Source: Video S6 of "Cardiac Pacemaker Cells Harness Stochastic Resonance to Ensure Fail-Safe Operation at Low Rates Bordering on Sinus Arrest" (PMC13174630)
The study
The authors ask how signals of different kinds in the sinoatrial node (SAN), the heart's pacemaker tissue, contribute to heartbeat generation. They combine calcium imaging of intact mouse SAN, electrical recordings from isolated rabbit SAN cells, and numerical models.

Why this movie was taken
It belongs to the description of calcium signals in intact SAN tissue, and complements high-speed camera movies with confocal microscopy, which resolves more detail within single cells (confocal set: 3 mice). Grey level is calcium indicator fluorescence, brighter when calcium is higher; the indicator is Fluo-4 in the camera recordings and probably here too. No drug treatment is mentioned. There are four panels with printed titles: top left "Small frequent LCRs" (LCR = local calcium release; bar 100 µm); bottom left, a zoom of its blue box (bar 100 µm); top right "Waves" (bar 50 µm); bottom right "Incoherent firing" (bar 50 µm). Red ellipses are drawn by the authors to mark places to watch. Frame interval and duration are not known, and no clock is printed.

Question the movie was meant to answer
What calcium activity occurs in individual cells at the marked places, and how does it vary in size, speed and timing?

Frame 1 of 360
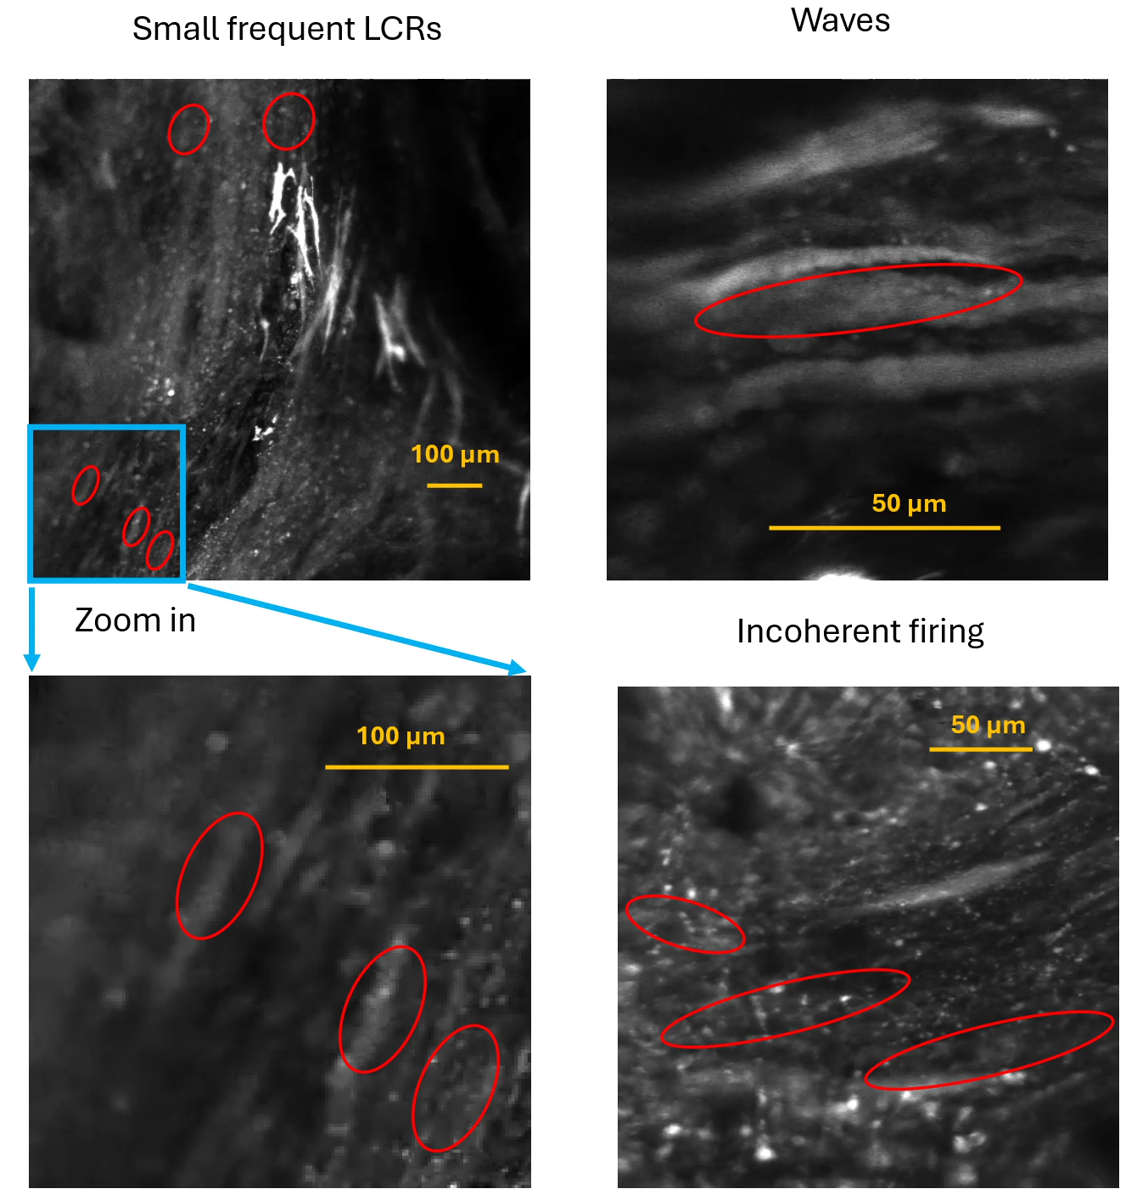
The tissue is intact mouse sinoatrial node, where slender pacemaker cells lie in loose bundles among connective tissue and other cell types. From other work, each cell's sarcoplasmic reticulum is refilled by SERCA and releases calcium through ryanodine receptors. Local releases between beats drive inward current through the sodium-calcium exchanger, helping membrane channels bring the cell to threshold (PMC6121616, PMC5612473); the action potential then opens L-type channels and triggers a cell-wide transient. Release can also pass from site to site as a wave, and weak gap-junction coupling lets neighbours differ. The movie asks which of these modes each marked cell uses, and how regularly.

At this moment activity is already uneven. In the wave tissue the marked stretch, about 70 µm long, is brighter in its right half than its left, so calcium may already be raised there, while the thin cell beside it is brighter still. In the incoherent-firing tissue the marked cells are mostly faint; tissue just below them glows weakly, and a spindle-shaped cell nearby stands out. In the LCR zoom, the middle marked cell is slightly brighter and patchy, which could be local release or merely uneven dye. The brightest cells in the overview may be calcium-overloaded or heavily loaded with dye. Only changes over time can separate calcium level from dye content.

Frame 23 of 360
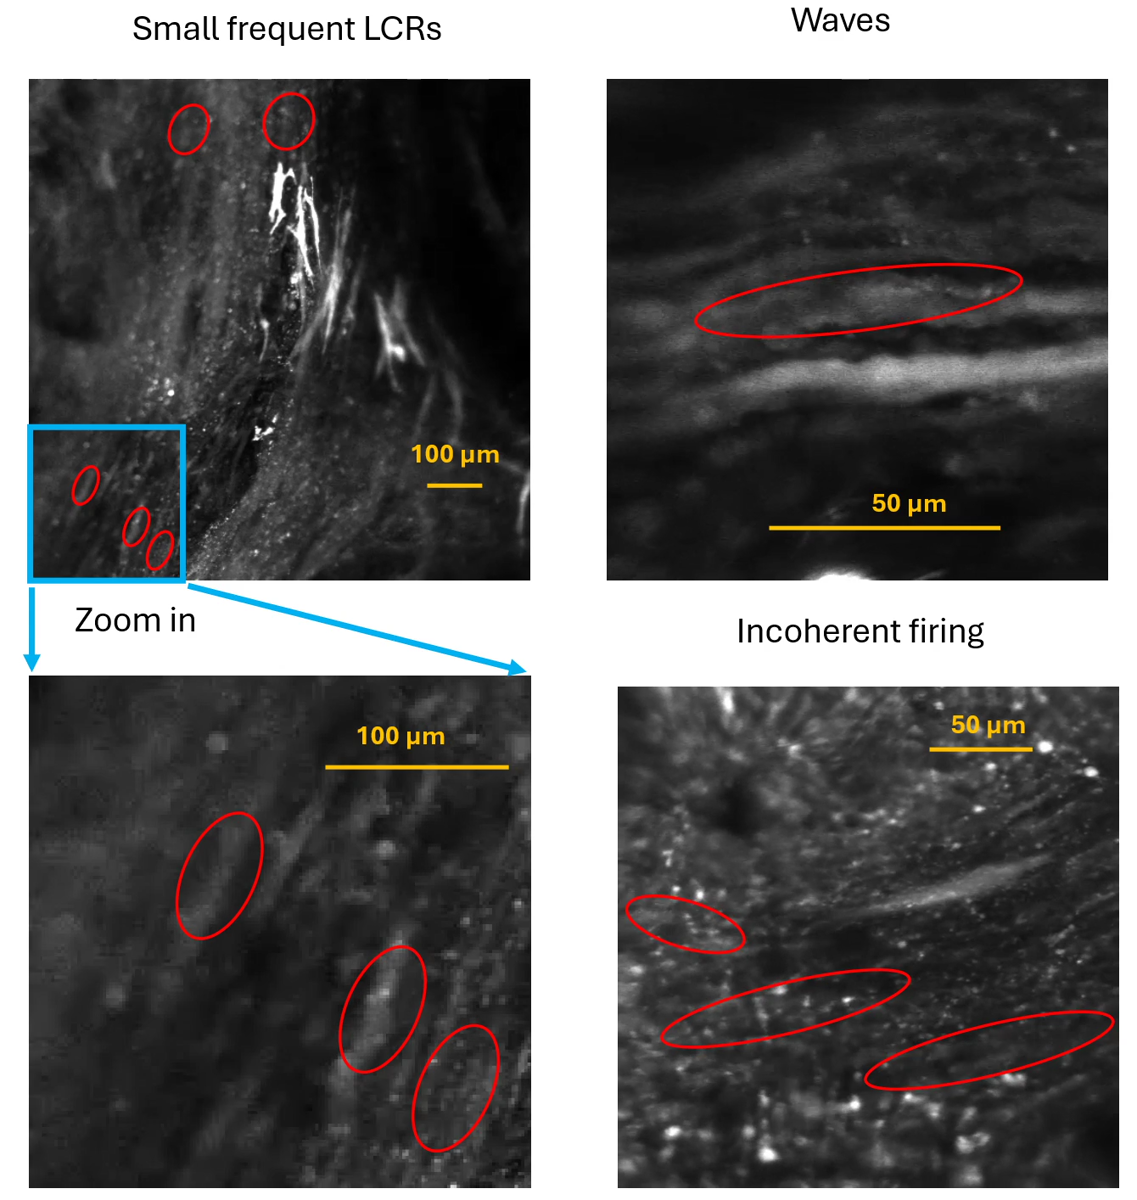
Neighbouring cells are raising calcium at different times. In the incoherent-firing tissue, the right-hand marked cell brightened along most of its length, together with a band continuing to its left, then went dark again. A rise this extensive fits a cell-wide transient, probably triggered by an action potential and ended by SERCA and sodium-calcium exchange. As it went dark, the left end of the left marked cell brightened briefly by about a third, so this small cell raises calcium after its neighbour rather than with it; the middle cell stayed faint. The nearby spindle-shaped cell barely changed, suggesting heavy dye or sustained calcium rather than firing.

In the wave tissue, the thin cell above the marked one dimmed until only its left tip glowed, and another farther above dimmed, as the long cell below brightened. Fixed bright specks stayed in place, so calcium change is likelier than movement. The marked cell brightened through its middle and right half and then faded, perhaps from local release, but shows no travelling front yet. In the LCR zoom, the left marked cell dimmed slightly; discrete releases are not seen yet.

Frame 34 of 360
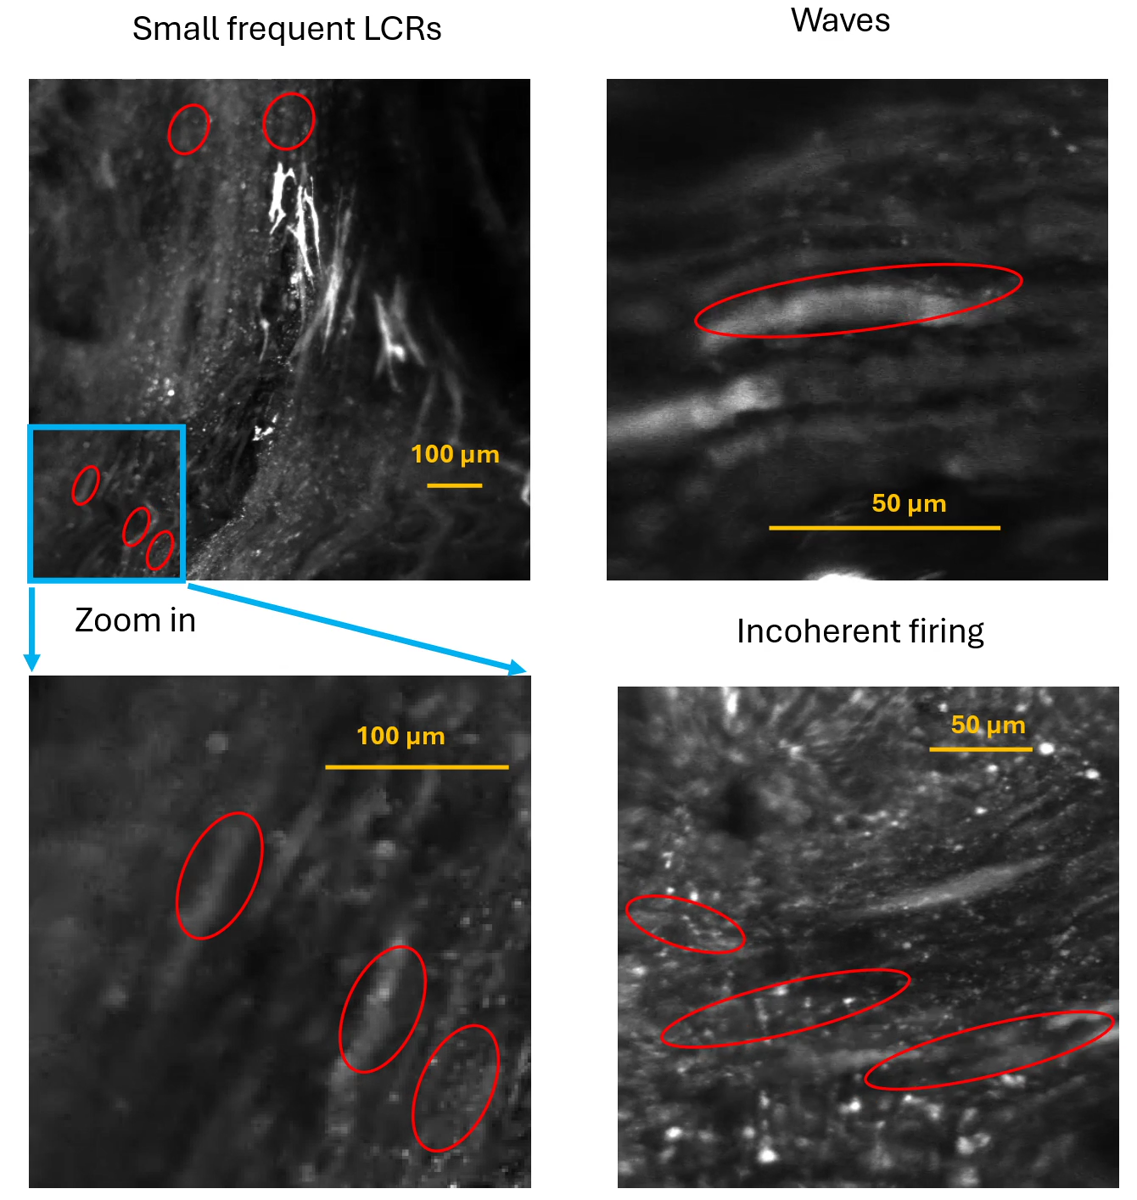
Calcium waves now travel along two neighbouring cells at different times. The long cell below the marked one first brightened further toward its left end; then its right side went dark while the bright zone moved left, out of the panel. The marked cell lagged: it was dark until its right half and the strand to its right lit up, then the signal crossed the remaining 20 µm or so to its left end as its right tip dimmed. The progression spans several successive confocal images, so a single scan that staggers one simultaneous transient cannot explain it. It fits regenerative release, with calcium from one ryanodine-receptor cluster igniting the next and SERCA and sodium-calcium exchange clearing calcium behind. Whether the long cell helped trigger its neighbour is unknown.

In the incoherent-firing tissue, the middle marked cell brightened and faded, then the right-hand cell and the band to its left rose again, so the middle cell can fire while the right-hand cell is quiet. In the LCR overview, both marked sites above the blue box brighten at a spot roughly 10 µm across in a single image, by about a quarter and a third. So small and brief a rise fits local release from a few ryanodine-receptor clusters. The left marked cell in the zoom brightens slightly along its length.

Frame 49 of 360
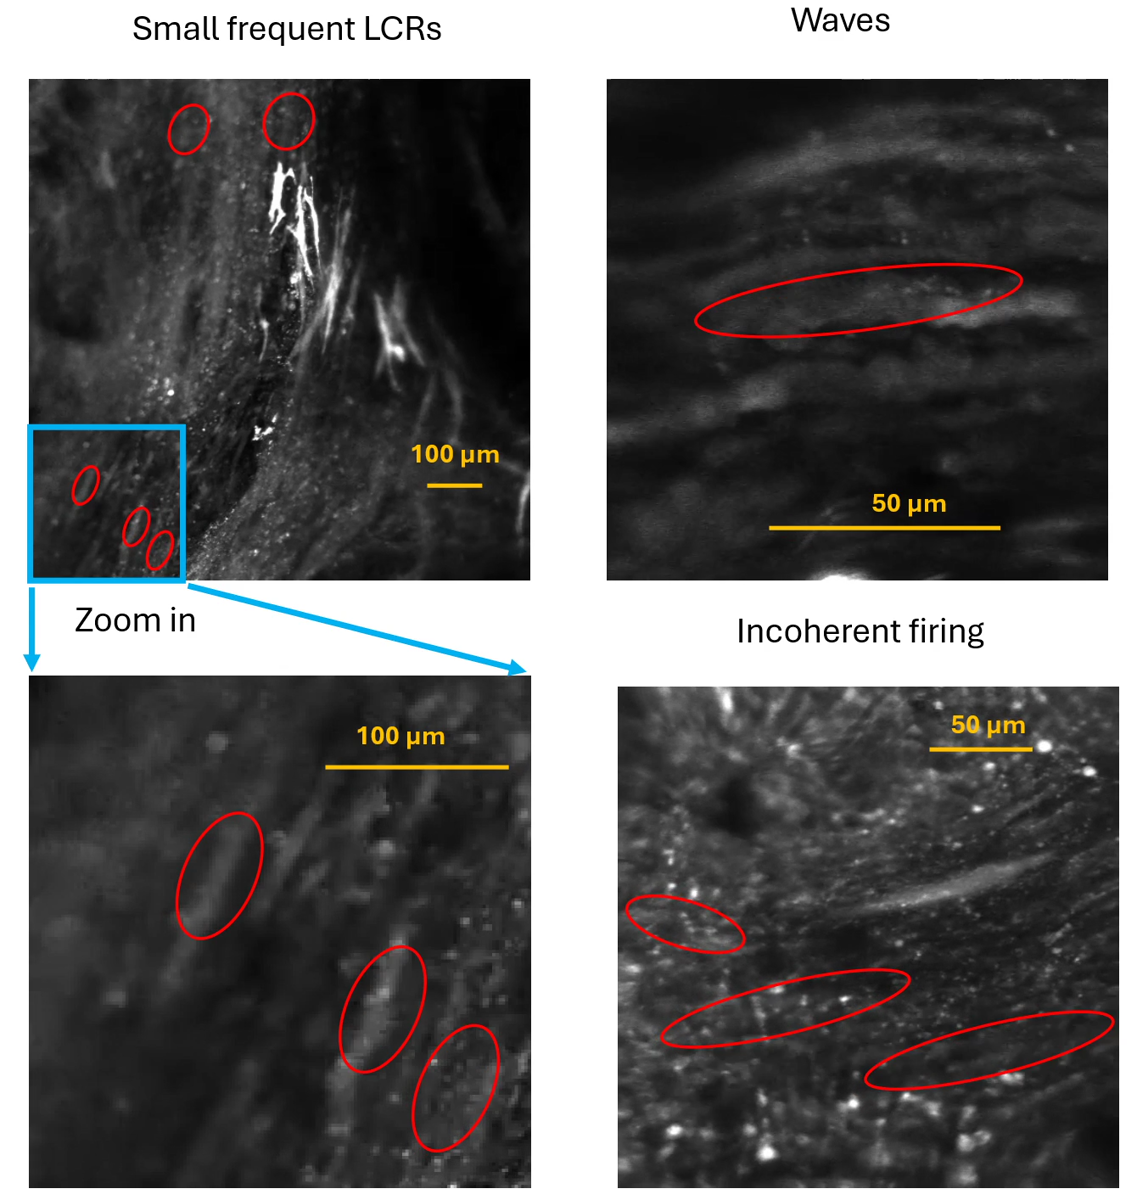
The marked wave cell releases calcium again before it has gone fully quiet. Its left end dimmed first while its middle and right half stayed bright; the signal then returned to the left end, broke into patches and faded. Now the cell is dark, while the strand to its right is lit. The return to the left end fits another leftward wave, probably as refilled stores and recovering ryanodine receptors allow release again, though overlapping cells could also contribute. The long cell below fluctuated on a different schedule, and the strand far above brightened late, so neighbours remain out of step.

In the incoherent-firing tissue, the right-hand cell and the band to its left went dark, rose together again and are dark now. This supports joint, cell-wide transients, while the left marked cell stayed nearly unchanged.

In the LCR zoom, the right marked cell brightens at one spot about 8 to 10 µm across, by nearly half, in a single image and then returns to rest, while the rest of the cell hardly changes. This is a discrete local release, a little larger than the 5 to 6 µm averages reported in isolated rabbit and guinea-pig cells (PMC5612473). Just afterwards the middle marked cell darkened as a curved strand appeared beside it, and both reverted; the tissue shifted sideways, so this is movement rather than calcium.

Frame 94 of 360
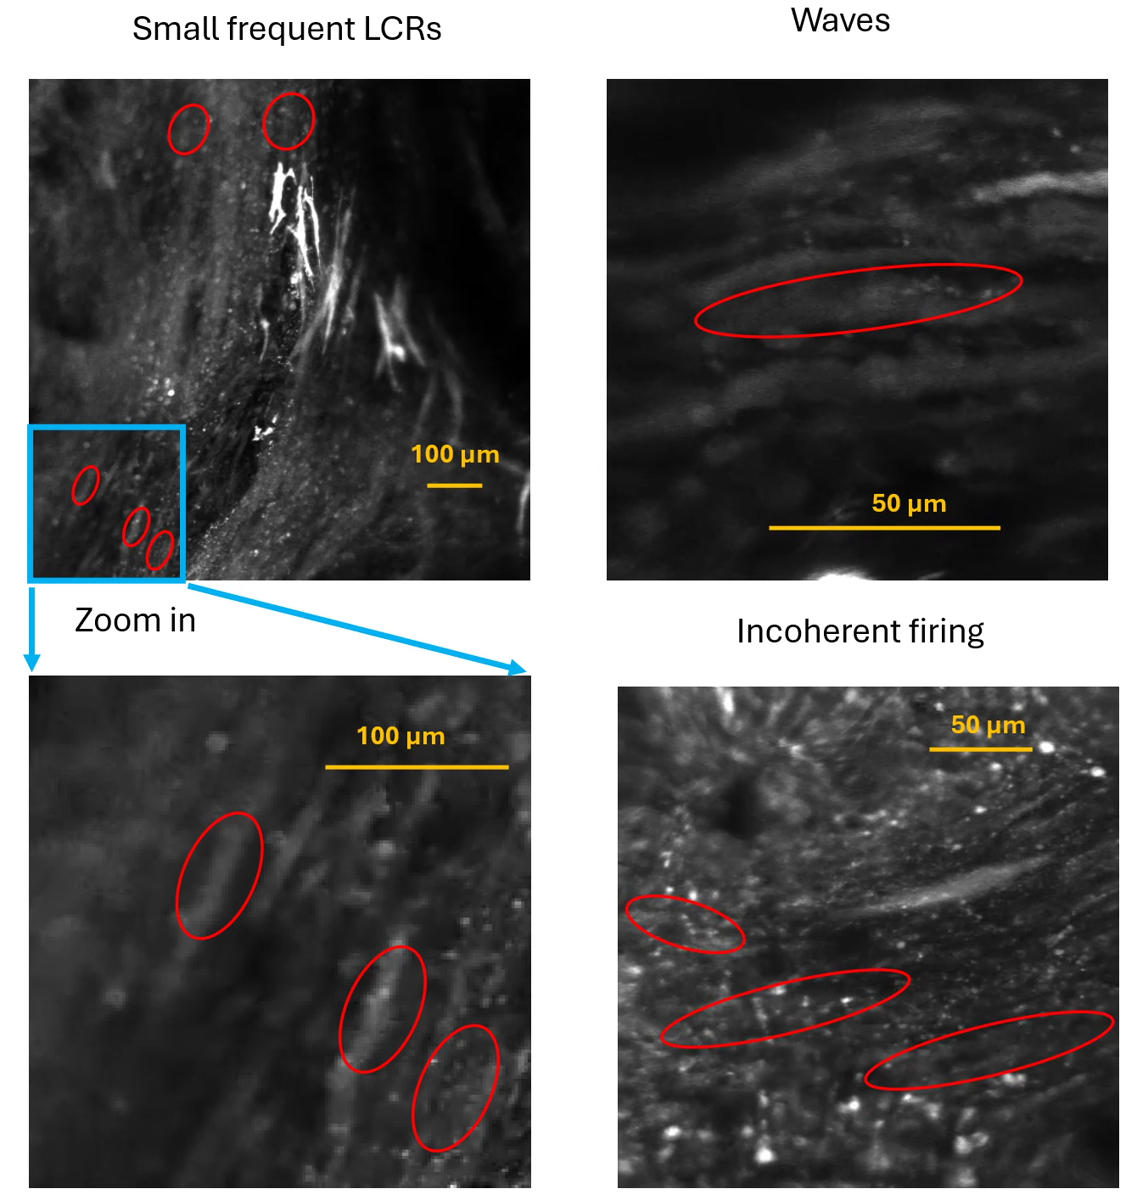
The marked wave cell carries another leftward wave and then falls into a quiet period. The signal left the strand to its right and lit the middle of the cell over roughly 30 µm; the middle then went dark as the left end lit, with a second patch right of the middle. In the next image that patch was replaced by a faint one left of the middle, a weaker front following the first, and then the cell stayed dark, probably while stores refilled and ryanodine receptors recovered. Meanwhile a strand above and to the right lit up, dipped and relit twice, which suggests repeated release rather than one brief transient.

In the incoherent-firing tissue, the middle cell fires with its lit zone shifting left by about 27 µm, as a wave would. The right-hand cell and band follow, then the left end of the left marked cell, and later the middle cell and the right-hand pair again. From about frame 63 this sequence reproduces frames 1 to 36 image by image, so the clip is looped about every 53 frames, and only one pass counts.

In the LCR panels, the local releases and the sideways distortion return unchanged about 41 frames after their first showing, so this clip loops too and the repeats strengthen neither interpretation.

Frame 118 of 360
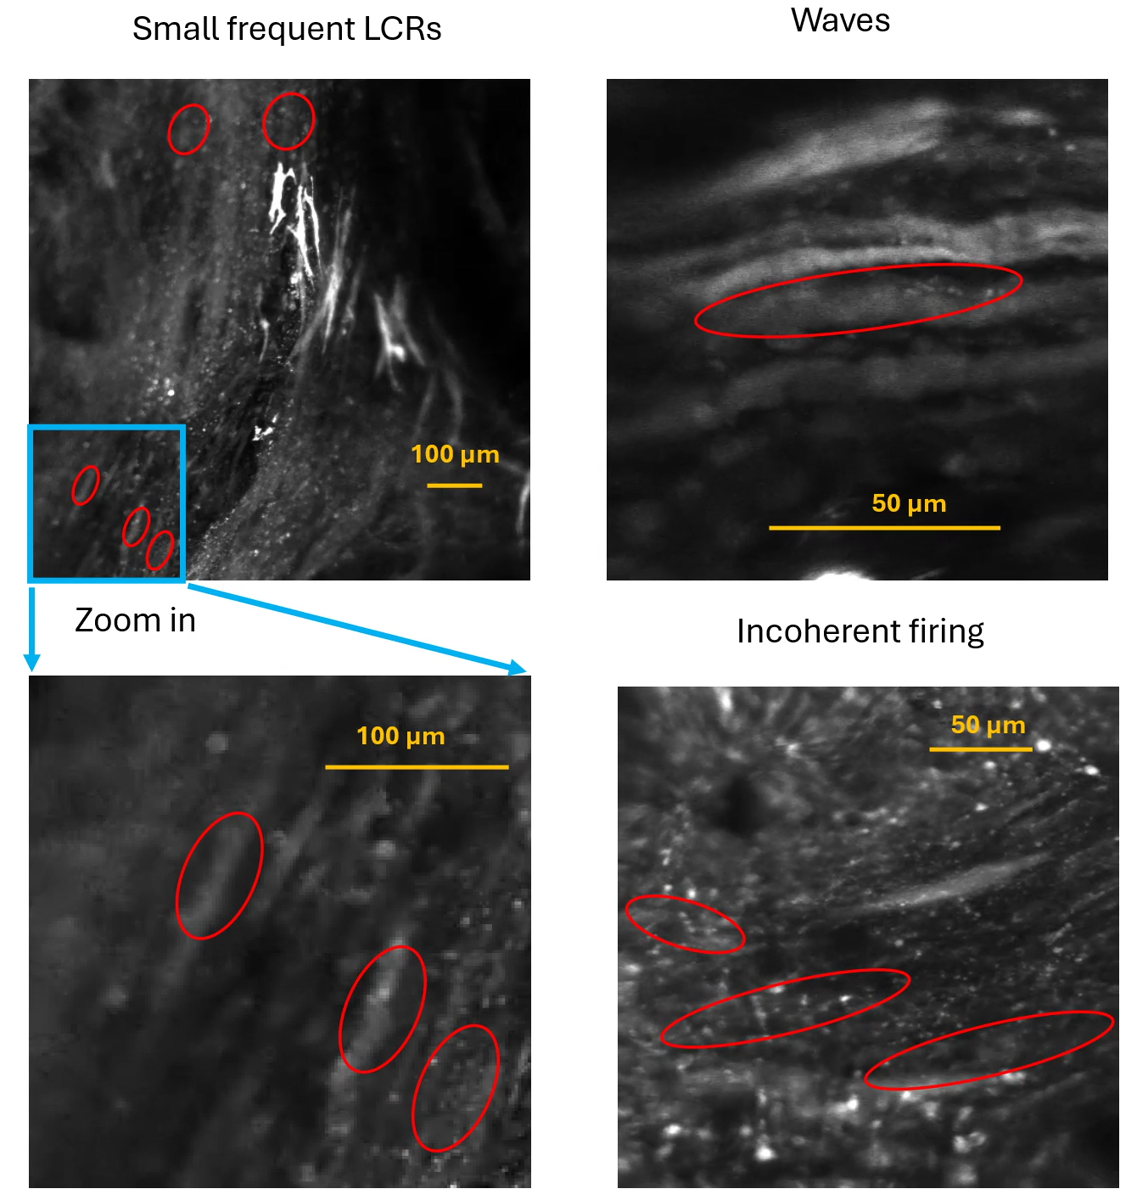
Release appears in other cells of the wave tissue while the marked cell stays mostly quiet, with no clear front. The strand above and to the right goes dark and the uppermost cell becomes bright in a single image, as the dim background also steps up. The clip probably restarts here, so this handover, and the length of the marked cell's pause, cannot be taken as real timing. The uppermost cell then slowly faded, partly recovering at the end. Meanwhile the signal appeared at the right end of the strand bordering the marked cell and spread left into the thin cell along its upper edge over several images, fitting another leftward wave. That cell stayed bright behind the front, so release probably outpaces clearance there, or repeats.

In the incoherent-firing tissue, the right-hand cell and its band fired before the middle cell, whose bright zone shifted left as it faded; these are the looped images again, not a new change of order. Now the lower edge of the band and tissue below it are lit without most of the right-hand cell. The lit area has a straight upper edge crossing several cells, as expected if a joint rise began partway through one scan.

The LCR overview replays its two spot-like releases, and tissue across its whole width shifts sideways by up to about 40 µm and returns within a small part of one scan, fitting contraction of the preparation.

